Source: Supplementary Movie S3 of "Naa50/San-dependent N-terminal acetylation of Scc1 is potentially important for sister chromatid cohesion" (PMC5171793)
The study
The authors use genetics, biochemistry and live imaging in Drosophila flies and cultured cells to ask what the N-terminal acetyltransferase Naa50/San does during cell division and development.

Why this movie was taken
It is one of several live recordings of Drosophila S2 cells treated for 96 hours with double-stranded RNA against san, to deplete Naa50/San; control-treated cells were filmed separately. The cells stably express GFP-Histone H2B (DNA/chromosomes) and mCherry-α-tubulin (microtubules). Three panels show the same field: left, tubulin in grey; middle, histone in grey; right, merge with histone green and tubulin red. Frames are maximum projections of 5 sections 0.8 µm apart, one every 30 s; 301 frames. The printed clock (h:min:s) runs from 00:00:00 to 02:30:00. There is no scale bar in the frames shown. A white arrowhead added by the authors marks an object of interest in some frames.

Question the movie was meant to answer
How do the chromosomes and microtubules behave over time in a cell depleted of Naa50/San?

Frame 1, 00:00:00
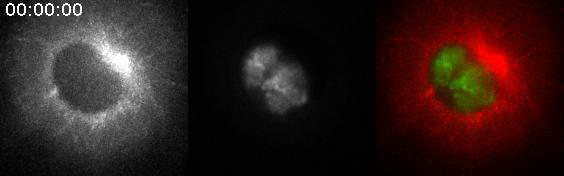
This is a single Drosophila S2 cell preparing for mitosis, with Naa50/San depleted by RNAi. Normally, chromosomes condense, centrosomes nucleate microtubules and the nuclear envelope opens. Kinetochores then capture spindle fibres, and the sister chromatids, held together by cohesin, come under tension as they align at the spindle equator. Once every kinetochore is attached, the checkpoint is satisfied, the APC/C triggers cohesin cleavage and the sisters separate together. Naa50/San acetylates the N-termini of proteins, and earlier work in flies and human cells linked its loss to weakened sister-chromatid cohesion. The movie can therefore test whether chromosomes pair, align and separate normally without it.

For now the nucleus is still closed: mCherry-tubulin is excluded from a sharply bounded, rounded space that holds all the H2B, so the envelope is still acting as a barrier. The chromatin is lobed and textured, with brighter clumps but no separate chromosomes, which fits late G2 or early prophase. The H2B-poor cleft between lobes is probably the nucleolus. Microtubules concentrate in a bright mass against one side of the nucleus, probably around a centrosome, and a much weaker focus opposite may be a second one. No spindle exists yet, so cohesion cannot be judged.

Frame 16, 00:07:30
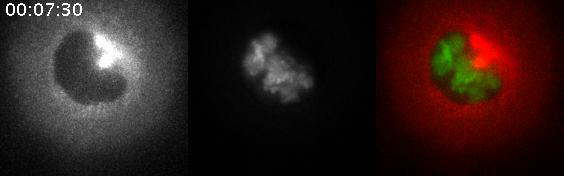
The cell is moving through prophase: it is dismantling its interphase microtubule array and concentrating polymer at its main organising centre, which now pushes deep into the nucleus. Fine radial microtubules were visible at first but have given way to diffuse tubulin, while the mass beside the nucleus has become denser. The adjoining nuclear surface first flattened, dented by 6 min, then folded into a deep notch within about 90 s as the mass split into two lobes. Growing microtubules and envelope-bound dynein probably supply the force. The lobes could be two neighbouring asters, but centrioles are unlabelled.

Tubulin is still excluded from the kidney-shaped nucleus, so this is indentation, not yet clear envelope rupture; in fly cells the envelope typically opens first near the poles. H2B is clumpier, consistent with ongoing condensation, and cohesion still cannot be judged. The weak opposite focus has faded, making a second centrosome there less likely than I suggested.

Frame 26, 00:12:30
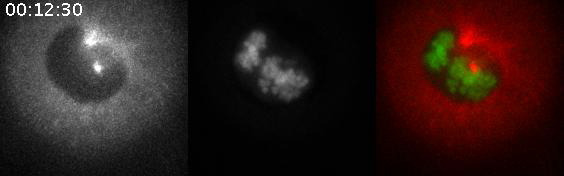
The cell is in late prophase and is resolving its microtubule mass into two asters, which supports the earlier guess of two centrosomes on the same side of the nucleus. The connecting polymer thins by about 9 min, leaving two compact foci: one at the mouth of the nuclear notch, the other apparently deep inside it, although projection could place it above or below the nucleus. They then drift only slightly farther apart, probably driven by kinesin-5 (Klp61F) and dynein. The brightest polymer falls to about a third of its area between 08:30 and 12:30; the inner focus tightens to about half its size, while the outer one mainly loses the material around it. Polymer is therefore being lost or rearranged; bleaching may contribute.

The far nuclear rim still excludes tubulin sharply, but the notch edge has blurred and faint tubulin extends beside it. This could be early local leakage, not yet proven rupture. Meanwhile H2B has resolved into distinct clumps in two groups separated by a widening gap, consistent with advancing condensation. These clumps do not resolve sister chromatids, so cohesion remains untested.

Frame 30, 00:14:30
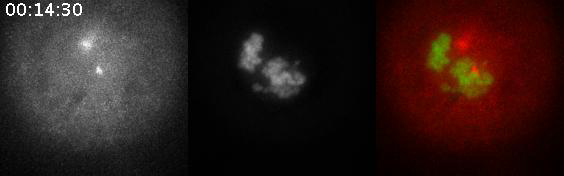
The nuclear barrier has now failed, taking the cell from prophase into prometaphase. Tubulin inside the nucleus climbs from about 55% of the surrounding cytoplasmic level at 12:30 to about 75% at 13:30; by 14:00 only a faint outline remains, and by 14:30 mCherry-tubulin is almost even across the former nucleus. Filling within about 90 s fits soluble tubulin diffusing in once CDK1 and other mitotic kinases disassemble nuclear pores and lamina. In S2 cells about half of prometaphases are still surrounded by nuclear membranes [PMC6003134], so loss of the barrier need not mean the whole envelope has gone. Any earlier leak at the notch must have been too small to equalise tubulin.

Microtubules can now reach kinetochores, but no spindle fibres are visible. The two foci stay close together on one side and have both become smaller and weaker, the inner one by about half, so the poles are neither opposed nor yet building strong asters. H2B remains in two groups, with small clumps now standing out at the larger group's edge, probably individual chromosomes or their arms. Sister cohesion remains unresolved.

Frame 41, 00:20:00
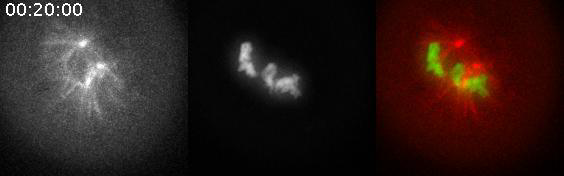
The cell is in early prometaphase and is rebuilding its microtubules into a spindle, but with poles still close together. Both foci brighten by 15:30-16:30, consistent with mitotic kinases recruiting γ-tubulin, and fine fibres spread from them from about 17:00. Fibres fan past the chromatin by 18:00-20:00, and the outer focus shrinks as its aster spreads.

A third, smaller focus appears by 16:00 among the chromosomes, moves nearer the inner pole within the next minute, and by 20:00 is joined to it by a bright bundle. It could be chromatin- or kinetochore-nucleated microtubules gathered by dynein or Ncd, or an extra centrosome, which S2 cells often carry; tubulin alone cannot tell.

H2B tightens into compact, rod-like masses, and the faint outlying clumps are drawn in, probably by condensation and microtubule capture. The chromosomes form a broken arc with one group set apart, not a plate. Individual sisters and stable bi-orientation are not visible, so cohesion remains untested.

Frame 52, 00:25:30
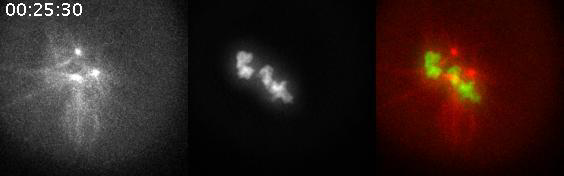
The cell is still in prometaphase, and its third microtubule focus has become a major organising site instead of merging into the inner pole. It grows into a bar, the broadest of the three foci and about as rich in polymer as either pole, while its bridge to the inner pole thins. From 21:00 to 24:30 it extends a thick bundle into the cytoplasm opposite the original poles, and long fibres fan sideways; by 25:30 the bundle has loosened into several strands. This could be an aster growing plus ends outward, or chromosome-nucleated fibres forming a half-spindle with unfocused minus ends; without a polarity or centrosome marker, neither is excluded.

The two original poles remain close, so no bipolar axis has formed. A short, persistent bundle from the outer pole points to the isolated chromosome group, probably a kinetochore fibre. The other chromosomes draw into a more continuous row, but the gap remains. Sisters are unresolved, so the disorganised layout cannot yet be attributed to lost cohesion.

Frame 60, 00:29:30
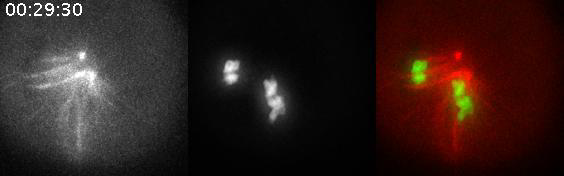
The cell is still in prometaphase, but it is clustering its poles rather than separating them. The third focus joins the inner pole as one bent, bright structure by 29:30, so the separate organising site I described last time looks transient. This convergence fits minus-end clustering by Ncd and dynein, though projection could exaggerate it. Fibres now leave this shared side in two main directions: strong bundles reach past the isolated chromosomes, and the loose strands beside the other group condense towards a single thick bundle.

The isolated group moves steadily away from the poles, widening the gap, while the larger group swings round to lie more nearly along the second bundle. A projecting arm stretches out at about 27:00-28:00, then draws back in. Chromokinesins such as Nod, or plus-end-directed kinetochore motors, could drive this outward movement along microtubules. It is unlikely to be anaphase: the groups are unequal, neither is carried towards an opposing pole, and no sisters are seen parting, so cohesion remains untested.

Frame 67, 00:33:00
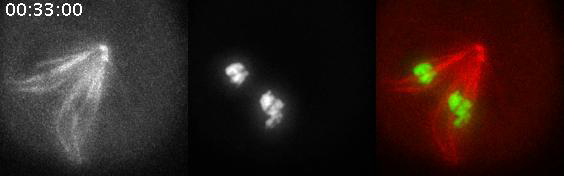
The cell is still in prometaphase and has gathered its microtubules into an essentially monopolar array. The outer pole and the bent inner structure halve their separation by about 31:30, sit side by side by 32:00 and share one compact apex by 33:00, extending the clustering that Ncd and dynein probably drive. The merged apex also shifts away from the chromosomes, lengthening the fibres between them, perhaps by polar ejection forces or cortical pulling.

Long bundles now run from it past both chromosome groups. Those beside the larger group bow outward and reconverge at their far ends, so a second, acentrosomal pole could be starting there; bent plus-end bundles at the cortex would look similar.

The isolated group rotates, while the larger group shortens from a chain into a broader cluster with a small loop at its far end, probably a folded arm. The gap between the groups hardly changes, so this is rearrangement, not anaphase. Paired lobes cannot be identified as sisters, and cohesion remains untested.

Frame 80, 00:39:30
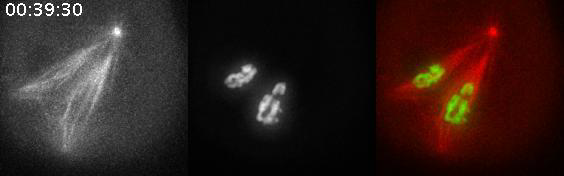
The cell is still in prometaphase, but its chromosomes are now being drawn out along the fibres. The clustered poles fuse into a single tight focus by about 34:30, and this apex keeps moving away from the chromosomes. Two arms of bundles diverge from it, one through each chromosome group, and their far ends taper to separate points. This supports acentrosomal minus-end focusing there, making a V-shaped, potentially three-poled spindle, although the end beyond the larger group splays and refocuses.

The larger group opens from a cluster into a ring between 35:00 and 37:00, then elongates into roughly parallel rods. From about 36:30 a small piece extends from it towards the apex, leaving only a narrow connection by 39:30. The isolated group also stretches along its arm, mostly after 36:00. Kinetochore pulling towards opposed ends of each arm is probable. The parting piece could be a whole chromosome, an arm or a prematurely freed sister; without centromere markers, cohesion loss is possible but unproven. No coordinated separation indicates anaphase.

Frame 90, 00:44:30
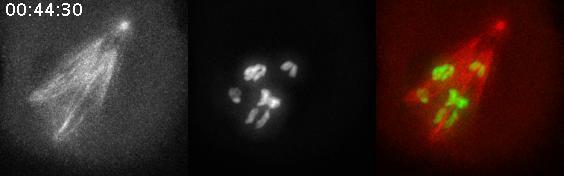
The cell is now losing links between chromosomes or chromatids piecemeal while its spindle is still forming. The piece nearest the apex is free by 40:00, and a third body leaves the isolated group towards that arm's far pole by about 42:00. Two rods are drawn from the larger group towards the other far pole: one stretches into a strand, thins by 43:00 and gives way by 44:30; the other looks almost detached at 41:30-43:00, but a thin bridge still ties it to the group at 44:30.

Kinetochore fibres probably provide this pull. By 44:30 the apex-side piece is a V with its bend poleward, as expected of a chromatid towed by its centromere, although splayed sisters could look similar. Normal anaphase separates sisters almost together; this staggered, multidirectional scattering better fits cohesion failing under tension, although whole-chromosome movement or abnormal anaphase remains possible.

Meanwhile fibres fill the space between the arms and the two far poles draw closer, making a more bipolar wedge. The fibre ends also recede from the apex, suggesting the centrosome is detaching.

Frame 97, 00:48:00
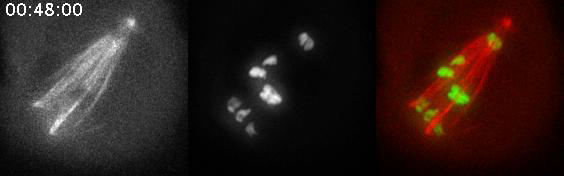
The cell continues to lose chromosome links one at a time, and its scattered pieces are now sorting towards the spindle ends. The thin bridge that still ties a rod to the central group stretches at 45:00-45:30 and parts by 46:00, leaving a stub that shrinks back into the group, as expected of elastic chromatin released from tension. The isolated group also elongates along the fibres and splits by 47:30, its smaller part lying towards the apex.

The V-shaped piece travels steadily almost to the apex-side fibre tips, while three pieces gather near the two far poles, probably pulled by kinetochore fibres. Yet the bright central group stays together and compacts, so separation remains asynchronous. Sisters losing cohesion prematurely fits well, but resolving chromosome tangles or disordered anaphase could look alike.

The microtubules consolidate into longer, more parallel bundles. Their apex ends approach the still-separate centrosome again, so detachment is not simply progressing.

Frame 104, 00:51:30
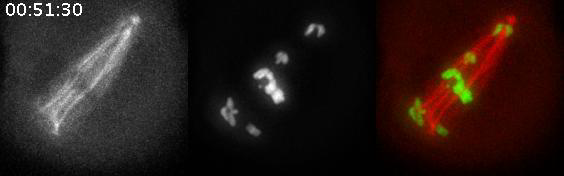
The cell is still trying to align chromosomes even as others sit near the poles, so this is not an orderly anaphase. The larger piece of the isolated group and the central cluster extend towards each other at 48:30-49:00 and meet by 50:00, forming a continuous chain roughly across mid-spindle. They probably include chromosomes still cohesive enough to be pulled from both ends and congress, though projection cannot distinguish a true link from contact. A faint dot beside the chain from 49:00 may be a tiny fourth chromosome or a fragment.

The apex-side piece nears the centrosome and splays into a V with its bend poleward, as if towed by its centromere. A smaller piece follows, while the two pieces nearest one far pole merge into a branched cluster. Polar scattering alongside a partial plate fits patchy cohesion loss, but misattached whole chromosomes could look similar.

Fibres meet the centrosome again by 51:30, and the far ends draw closer, so the spindle becomes narrower and more bipolar; the earlier detachment was temporary.

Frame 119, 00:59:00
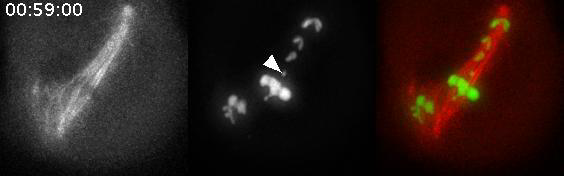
The cell is now aligning its remaining chromosomes while single chromatids or chromosomes still wander, so metaphase-like congression and scattering coexist. The central chain compacts into a short plate across the spindle, and fibres meet it from both sides with a gap between them from about 53:00 to 56:30, which suggests that part of it is bi-oriented under tension.

The piece trailing the apex-side V drifts poleward, unfolds by 58:00 and separates into two by 59:00, another isolated, late split. A tiny bud appears on the plate's apex side by about 54:30 and detaches by 58:00; the authors' arrowhead marks it, and their legend calls it a single chromatid. The earlier dot probably joins a thin, knobbed projection facing the opposite pole, so these could be fourth-chromosome sisters, but a fragment is possible.

The far poles converge further, then fibres splay sideways again after about 55:00, rebuilding a weak third pole. The lone rod leaves its pole after 56:30 and joins the neighbouring cluster. Such reversal suggests unstable, tensionless attachment, as expected of unpaired sisters, and argues against ordinary anaphase.

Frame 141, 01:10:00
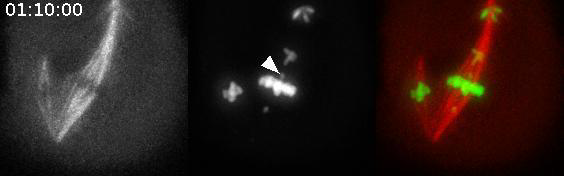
The cell is holding in a prolonged, metaphase-like state, about 55 minutes after the nuclear barrier failed. The plate stays compact and fibres meet it from both sides across a clear gap, so its chromosomes probably keep enough cohesion to bi-orient. The checkpoint is probably still blocking APC/C because the scattered chromatids lack stable, tense attachments.

The lone rod that had come away from its pole leaves the side cluster at 01:00:00 and joins the plate's end by about 01:01:00, completing a trip from pole to equator. The knobbed projection breaks free by 01:02:00 and drifts poleward, while the arrowhead-marked dot stays near the plate's other face. This mirror pair strengthens the case for separated fourth-chromosome sisters, parted without general anaphase, though fragments remain possible. The two apex-side bodies touch again at 01:00:00 and then travel together, so their separation did not last.

The shared far pole sharpens, while the third pole's fibres form a side arm from 01:02:30 to 01:04:30. The side cluster sits midway along it, perhaps balanced between two poles. The apex itself drifts out of view by about 01:04:00, so spindle length can no longer be judged.

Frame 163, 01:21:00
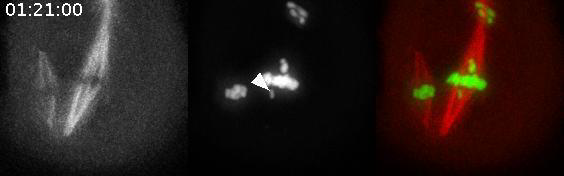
The cell is still held in its metaphase-like state, about 67 minutes after the nuclear barrier failed, and its loose chromatids keep changing position. The arrowhead-marked dot merges into the plate by 01:13:30, and a dot emerges from the opposite face at about 01:19:30. The dot already on that side also moves into the plate, from 01:12:30 to 01:15:00, so for a while both are hidden and which is which rests on the authors' arrowhead. The two meet at 01:20:00 and form a short rod. A lone sister switching poles would do this: without a partner to resist, its attachment lacks tension, so Aurora B probably releases it and it is recaptured; in fly embryos, fully separated chromatids go through such cycles of detachment and reattachment [PMC6168270].

The smaller apex-side piece unfolds at 01:17:30, then travels to the plate, while the V at the apex loses its bend-poleward shape, suggesting altered attachment. The plate itself stays intact between two opposed sets of fibres, so there is still no anaphase. The side cluster tumbles and compacts along its arm, whose base separates from the shared far pole by 01:21:00, so that pole is only loosely focused.

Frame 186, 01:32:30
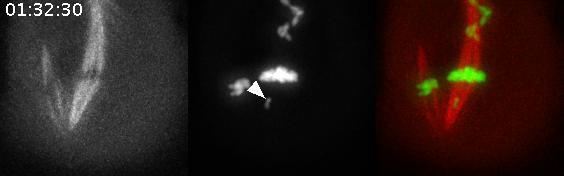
The cell stays arrested in its metaphase-like state, about 78 minutes after the nuclear barrier failed, and still cannot hold its loose chromatids at the equator. The smaller apex-side piece leaves the plate and travels back towards the apex, mostly before 01:27:00, then slows and opens into a branched shape. The arrowhead-marked rod moves the other way, mainly between 01:25:00 and 01:30:00. These opposite departures are not anaphase: the bright plate stays whole, a little tighter, between two fibre sets. Repeated trips to and from the plate fit unpaired sisters pulled by one pole, with tensionless attachments released and remade, probably keeping the checkpoint active.

The marked rod proves to be two bodies: they come apart at 01:30:00, touch, part again at 01:31:30 and are together by 01:32:30. It could be both fourth-chromosome sisters in one half-spindle, without stable cohesion between them.

The larger apex-side piece opens into a zigzag, and the side cluster splays into finger-like rods, perhaps chromatids loosening. The side arm's base rejoins the far pole by 01:27:00, then partly separates, so that pole remains poorly focused.

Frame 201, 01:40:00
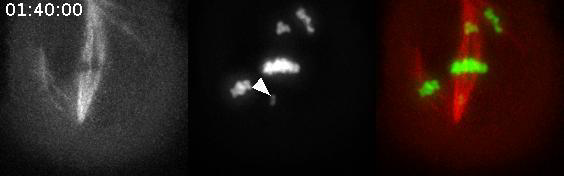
The cell is still arrested in its metaphase-like state, now about 86 minutes after the nuclear barrier failed, and the two bodies of the arrowhead-marked pair keep parting and meeting. They come apart along the spindle axis again at 01:35:00, touch at 01:36:00, separate more widely at 01:37:30 and are together again by 01:39:00. This repetition strengthens the case for two fourth-chromosome sisters lacking stable cohesion, both in one half-spindle and probably pulled by independently growing and shrinking kinetochore fibres. A fine chromatin thread too faint to see could still link them.

The plate stays whole, its distance to the far pole barely changes, and fibres still meet it from both sides, so this is not anaphase. The larger apex-side piece moves sideways off the main bundle and back towards the equator, alongside faint fibres splaying from the apex, perhaps after changing attachment. The smaller piece stays on the bundle and compacts, and the side cluster's fingers draw in, which weakens my suggestion that its chromatids were loosening. The side arm thins while the main far pole sharpens.

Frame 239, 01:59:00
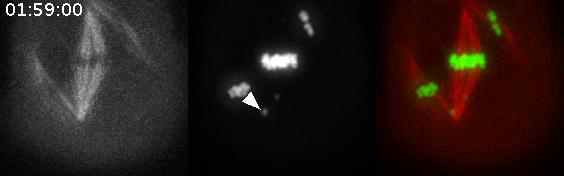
The cell is still arrested in its metaphase-like state, about 105 minutes after the nuclear barrier failed, yet it keeps gaining and losing hold of loose chromatin. The paired dots, still together at 01:49:30, turn across the spindle by 01:52:30, resolve as two bodies from about 01:53:00 and move well apart after 01:56:30. By 01:59:00 the arrowhead-marked body sits almost at the far pole while its partner lags nearer the plate, their widest separation since they paired here. This weakens the idea of a persistent thread and fits two fourth-chromosome sisters moving independently, though fragments remain possible.

The smaller apex-side piece leaves the main bundle, approaches the equator and joins the plate's end by about 01:53:30, lying flush by 01:58:00. It has docked and left before, so this need not mean stable bi-orientation; a lone chromatid held by both poles could also sit there.

The larger piece straightens beside a strengthening side bundle from the apex, probably attached to it, and is drawn into two lobes joined by a dim neck at 01:57:00-01:58:00. The neck brightens again by 01:59:00, so this near-split, too, has not gone to completion. The plate stays whole between two fibre sets, so anaphase has not begun.

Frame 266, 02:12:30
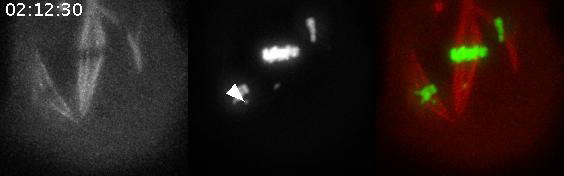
The cell is still arrested in its metaphase-like state, about 118 minutes after the nuclear barrier failed, and one loose sister now appears to travel between microtubule bundles. The arrowhead-marked body leaves the far pole and reaches the side cluster by 02:03:30, is back between them near the pole by 02:06:00, then returns to the cluster's edge by 02:10:00. The side arm bows and rejoins the far pole, providing a likely track. Its partner makes its own trip, reaching the plate's face at about 02:07:00 and falling back by 02:10:00, so the two behave independently, as expected of unpaired fourth-chromosome sisters. Repeated kinetochore release and recapture, or plus-end motors such as chromokinesins, could drive the excursions.

The side cluster compacts into a block by 02:06:00, then splays into short projections, another reversible change. The larger apex-side piece turns and straightens beside a strengthening bundle, whose link to the apex is faint by 02:12:30, so that fibre may be detaching.

A compact, round tubulin focus without H2B or visible fibres comes into view beside the apex from about 02:04:00 and stays apart from it. The apex now lacks the bright dot it carried earlier, so this could be a detached centrosome. The plate tilts slightly but stays whole between opposed fibres, so anaphase has not begun.

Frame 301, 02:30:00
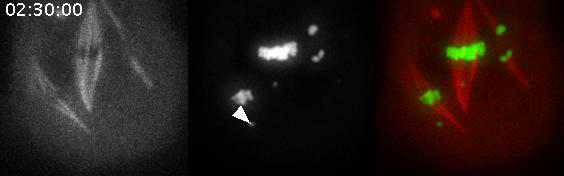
The cell ends the recording still in its metaphase-like arrest, about 135 minutes after the nuclear barrier failed, and is still losing chromatin links outside the plate. The larger apex-side piece kinks by 02:24:00, folds by 02:27:00 and appears as two bodies along the side bundle by 02:30:00. They could be sisters or tangled chromosomes coming apart, but an earlier split in this group reversed, and a thin link could remain unseen. That bundle reconnects visibly to the apex by 02:21:00-02:24:00, so its apparent detachment was temporary.

The arrowhead-marked body stays beside the side cluster until about 02:21:00, then travels alongside the arm towards its poleward end, probably pulled by one kinetochore fibre. Its putative sister hardly moves, again showing independence. The arm's base separates from the main far pole and extends past it, leaving the spindle multipolar.

The plate becomes more ragged but stays whole between opposed fibres. Patchy cohesion loss with a sustained checkpoint remains the best fit, though fragments and primary attachment defects are not excluded; one cell cannot establish cause.

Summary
A dividing cell condenses its chromosomes, captures them with a bipolar spindle and relies on cohesin to hold sister chromatids together until every kinetochore is attached. This cell entered mitosis recognisably: chromatin condensed, two probable centrosomes appeared on one side of the nucleus, and tubulin flooded in between 13:00 and 14:30. The poles then clustered into one apex (33:00-34:30) instead of separating. Fibres focused at far ends without visible centrosomes, giving a V-shaped array that narrowed towards bipolarity by 51:30. From about 40:00, chromatin pieces parted one at a time and scattered towards different poles, while other chromosomes gathered into a plate by 59:00. That plate stayed whole between opposed fibres until 02:30:00, about 135 minutes after the nuclear barrier failed, while loose pieces moved to and from it, changed direction and sometimes reassociated. Lone chromatids with tensionless, repeatedly remade attachments would explain these movements and could keep the checkpoint active, blocking anaphase.

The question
The movie clearly answers the descriptive question for this one cell. Chromosomes condense, but many scatter asynchronously (40:00-48:00) while others congress and stay in a plate (59:00-02:30:00). Microtubules pass from clustered poles to a wedge, then to a mainly bipolar spindle with side arms and a poorly focused far pole (33:00, 48:00, 01:21:00, 02:30:00). No anaphase occurs. The authors' control cell, by contrast, builds a compact bipolar spindle, aligns all its chromosomes and separates its sisters about 15 minutes after tubulin enters the nucleus. Their cell treated with a second, non-overlapping san dsRNA also scatters separate chromatin rods along its spindle, which argues against an off-target effect. The mechanism is only partly answered: the two dots moving independently (from 01:30:00) fit separated sisters, and the authors' legend calls the marked one a single chromatid, but fragments, misattached whole chromosomes or primary spindle defects are not excluded by this movie. Attributing the phenotype to Naa50/San loss still needs many cells and a rescue.

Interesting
First, both probable centrosomes end up at one apex, yet an opposing pole forms (33:00-51:30). This suggests acentrosomal minus-end focusing, perhaps by Ncd and dynein. I am moderately confident. A compact tubulin focus beside the apex after 02:04:00 could be a centrosome that has detached. Centrosome and EB1 markers, with Ncd or dynein depletion, would test both ideas.

Second, some chromosomes hold a plate for about 90 minutes beside scattered ones. In fly embryos, sisters come apart only when more than 80% of cohesin is removed, and losses near that threshold leave chromosomes joined but unstably attached [PMC6168270], so small differences in cohesin between chromosomes could give this mixture; a tense plate resisting longer is an alternative. The coexistence is clear, its cause uncertain. Chromosome-specific FISH and centromere markers, with inter-sister distances, would distinguish these, and Mad2 or BubR1 imaging with Mps1 inhibition would test whether the checkpoint sustains the arrest.

Third, the marked dot appears to cross the plate (01:13:30-01:19:30), although both dots are briefly hidden there and could be confused. It later travels between the far pole and the side arm, while its partner makes a separate trip to the plate (01:59:00-02:30:00). Unpaired fourth-chromosome sisters could be switching attachments. I am fairly confident that they are independent, less so of their identity. Fourth-chromosome FISH, labelled kinetochores and Aurora B inhibition would test this.

